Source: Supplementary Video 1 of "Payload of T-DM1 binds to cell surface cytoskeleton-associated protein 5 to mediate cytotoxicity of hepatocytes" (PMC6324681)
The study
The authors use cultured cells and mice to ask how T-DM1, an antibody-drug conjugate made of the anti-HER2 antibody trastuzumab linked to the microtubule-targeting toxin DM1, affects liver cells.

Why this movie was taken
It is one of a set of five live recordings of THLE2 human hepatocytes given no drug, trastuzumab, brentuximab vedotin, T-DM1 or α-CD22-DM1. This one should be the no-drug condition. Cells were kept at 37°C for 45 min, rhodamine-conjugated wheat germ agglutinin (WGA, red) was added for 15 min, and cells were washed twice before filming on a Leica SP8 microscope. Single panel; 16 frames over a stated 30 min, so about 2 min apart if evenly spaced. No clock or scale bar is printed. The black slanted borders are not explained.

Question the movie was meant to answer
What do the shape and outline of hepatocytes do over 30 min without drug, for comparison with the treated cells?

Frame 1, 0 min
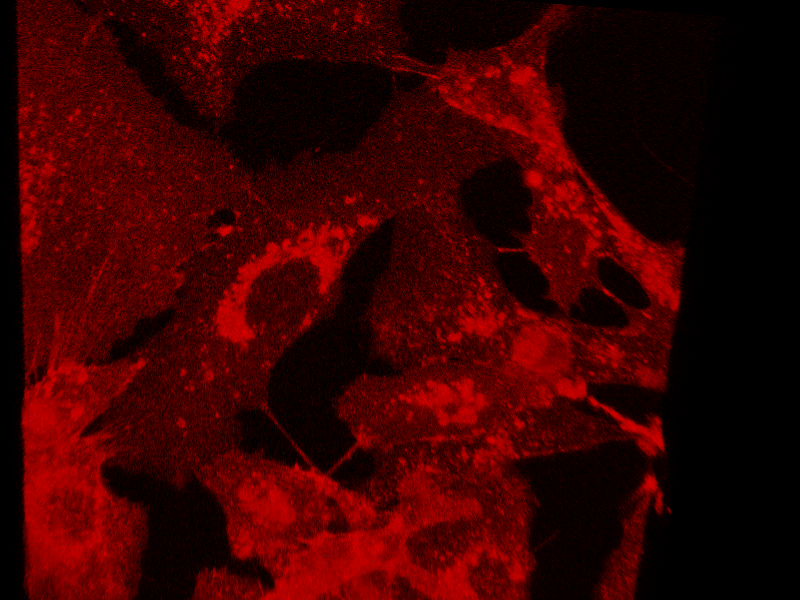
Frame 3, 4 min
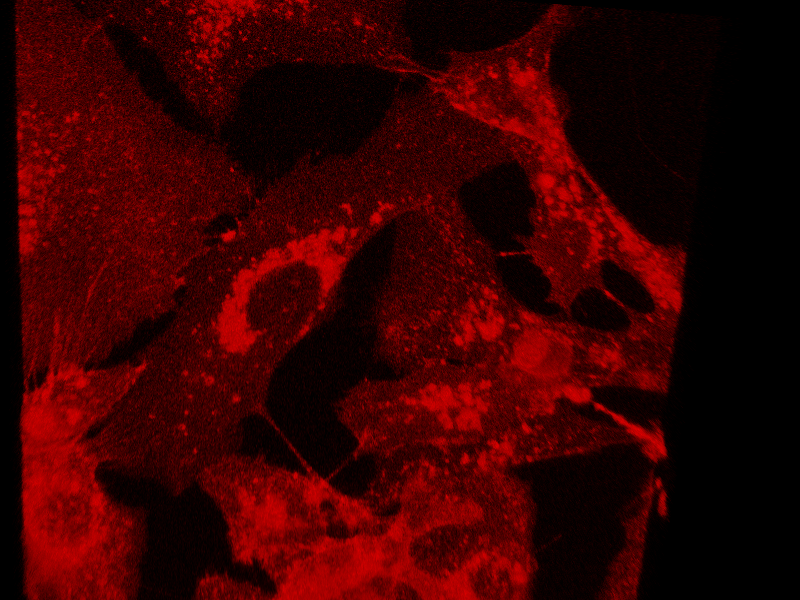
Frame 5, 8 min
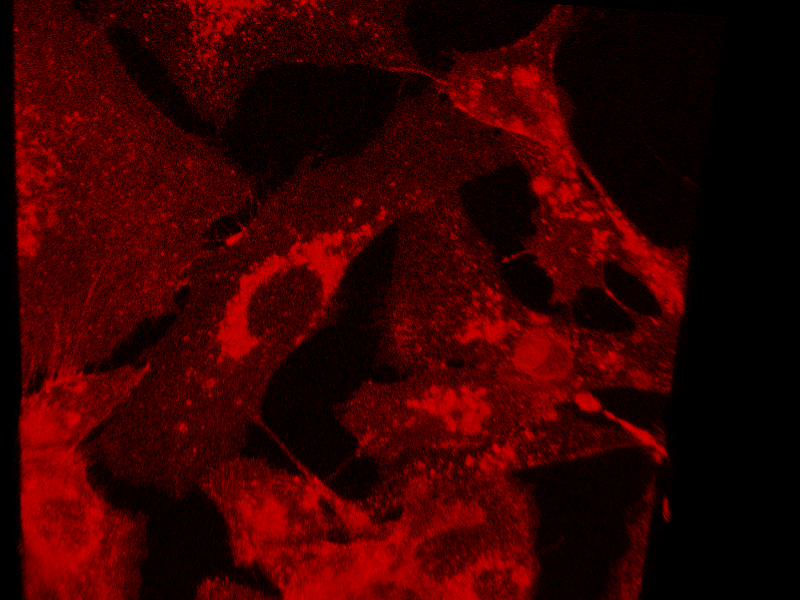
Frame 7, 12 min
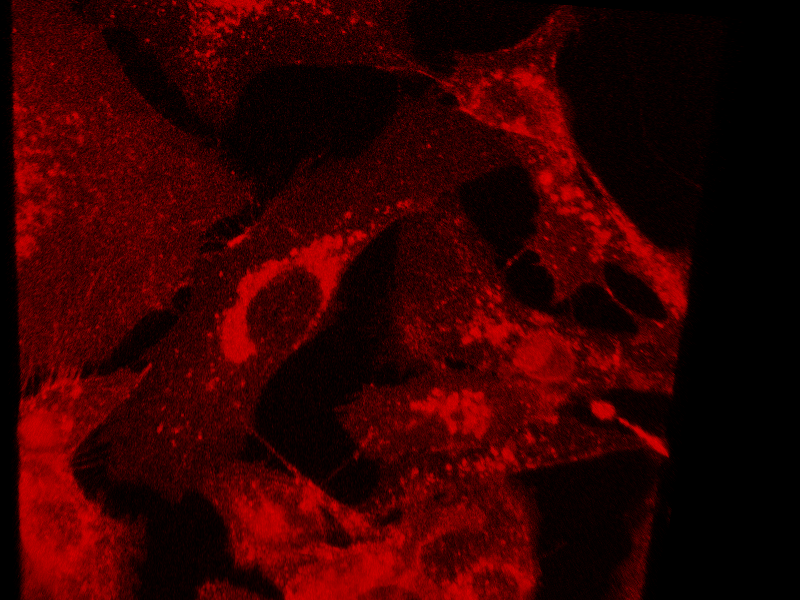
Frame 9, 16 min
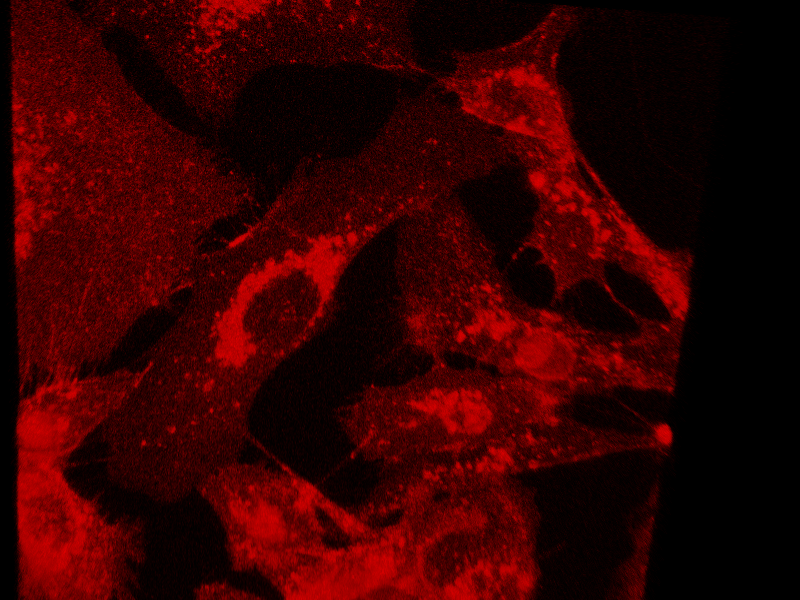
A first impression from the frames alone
Presumably drug-free hepatocytes progressively retract and lose contacts across the field. Most cells with visible edges give up ground and none clearly gains it. Contacts open beside the central cell by 4 to 8 min, at its lower-left corner by 12 min, between the pocket cells by 14 to 20 min, between the rounded gaps by 24 min and at the top cell by 28 min. Cell-covered area falls from about 76 to 68% in my earlier notes. A resting sheet should show protrusion and retraction in rough balance, so a one-way bias suggests a shared stimulus. Candidates are WGA cross-linking of surface glycoproteins, washing, light exposure or cooling (inference). This matters because the movie serves as the baseline for DM1 effects. The slanted borders suggest a tilted projection, so areas are approximate.

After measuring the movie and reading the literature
Untreated control liver cells pull back too
In the one movie meant to show undisturbed liver cells, 7 of 9 cell outlines pulled back over 30 minutes and about a tenth of the covered area was given up, although the paper says untreated cells did not change shape; the cause was not tested.

No movie in this set can show why the cells pull back. There is no unlabelled, low-light or pre-label recording, and the one available check, whether other non-DM1 wells do the same, came out mostly against a shared cause. What follows is one field, with a real movement and an untested reason.

The field is the paper's no-drug control (Figure 6A 'None'). Of 9 cell or cluster outlines that could be followed, 7 moved inwards, one cluster stayed put, and the bright upper-right cell moved slightly outwards. Covered area fell by 7 to 12% depending on threshold. A stricter test that corrects for fading finds 10.4% of the covered area lost and 1.35% gained, and changing its threshold barely matters. Of 295 edge points 135 withdrew and 37 advanced; fading alone produces 1 and 0 of 312. Thin parallel fibres remain where lamellae withdrew, which is how retracting cells leave their adhesions, and contacts open beside the central and pocket cells. So the first reader saw something real, but 'none clearly gains' is wrong: a small gap is also invaded.

The proposed reason is weaker. The trastuzumab field lost 3.1%, half at one site, with clear fibres. The brentuximab field lost 3.5%, partly in a pattern that residual drift would give; fading does not explain it, contrary to my earlier wording. Both had the same WGA and washes, and both bleached more, yet retracted less. Mild handling, lectin or light stress remains possible, at about even odds; chance turnover in one sparse field is nearly as good.

The paper says mock treatment 'failed to change cell morphology'. For this field that is too strong: its own panel shows the pocket widening. The text, Methods and supplement neither measure nor mention it, and give no WGA dose, laser power, filming temperature or number of fields. The main contrast stands: T-DM1 lost 27% and anti-CD22-DM1 15%, and the T-DM1 field shows blebs absent here. The 15 against 10% margin is modest, with one field each.

The nearest paper I opened, PMC5953990, shows that WGA used as a label reorganises endothelial actin within 30 min; rhodamine photodamage is also known (PMC11503488). What remains new is small: one measured case of a published WGA-labelled hepatocyte control that is not still. It is a caution about a baseline. Several fields, without WGA or with sparse light, would settle it.

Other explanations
1. Normal migration and turnover in a chance retracting phase, no stimulus (about 0.4). For: one field, sparse cells, 2 of 9 outlines not retracting, weak repeats. Against: loss-to-gain 7.7 over 30 patches. Patches are not independent cells.
2. WGA as the specific trigger (about 0.2, within the stress share). For: WGA but not succinylated WGA rearranges endothelial cortical actin in 30 min (PMC5953990). Against: the WGA protocol was the same in all fields, which differ about threefold among the non-DM1 ones; that effect needed CD31. Untested here.
3. Light on rhodamine (about 0.1, within the stress share). For: PMC11503488. Against: more bleached non-DM1 fields retracted less, though laser power is not given.
4. Bleaching or threshold artefact (below 0.02): fade-only null 1 of 312 points.
5. Drift, focus or tilt (below 0.05 for the main result): opposing edges separate and fibres appear. It may explain the outward upper-right edge and part of the brentuximab change.
6. Mislabelled movie (below 0.03): matches Figure 6A 'None'.

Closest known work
Nearest opened: PMC5953990 (passages). WGA, used as a label, induces nanotubes and cortical actin in endothelial cells within 30 min; succinylated WGA does not. Same: label perturbs cell shape on this time scale. Differs: endothelial, CD31-dependent, retraction not measured. Left as new: only the measured net retraction in one published WGA-labelled hepatocyte control field, cause unknown.
PMC11503488 (passages): rhodamine probes cause photodamage, actin shrinkage and blebbing in time-lapse; different probes and cells.
PMC8718804 (passages): blue light lowers PC3 motility over hours; no acute retraction in the passages returned.
PMC5710917 (passages): WGA causes vacuoles and death in cervical carcinoma cells; not acute retraction.
PMC11567556 (abstract opening only, not opened): phototoxicity in organoids.
PMC6324681 (source, opened): contains the movie, claims no change.

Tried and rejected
Bleaching, drift and single-threshold bias as causes in the main movie.
Brentuximab: fixed thresholds gave an apparent -18% area, 3.5% under the strict test. In my first version I called this 'about its fade null'; that was a wrong comparison, since the 3.1% null belonged to an uncorrected threshold and the strict test's own fade null is 0.00. The residual loss includes a thinning left-hand cell and edge shifts of drift-like pattern, so it is weak, not absent.
A triangle count of the closing gap was unusable because a thread crosses it.
Cooling search: nothing relevant.
The claim of a field-wide shared stimulus is not kept.

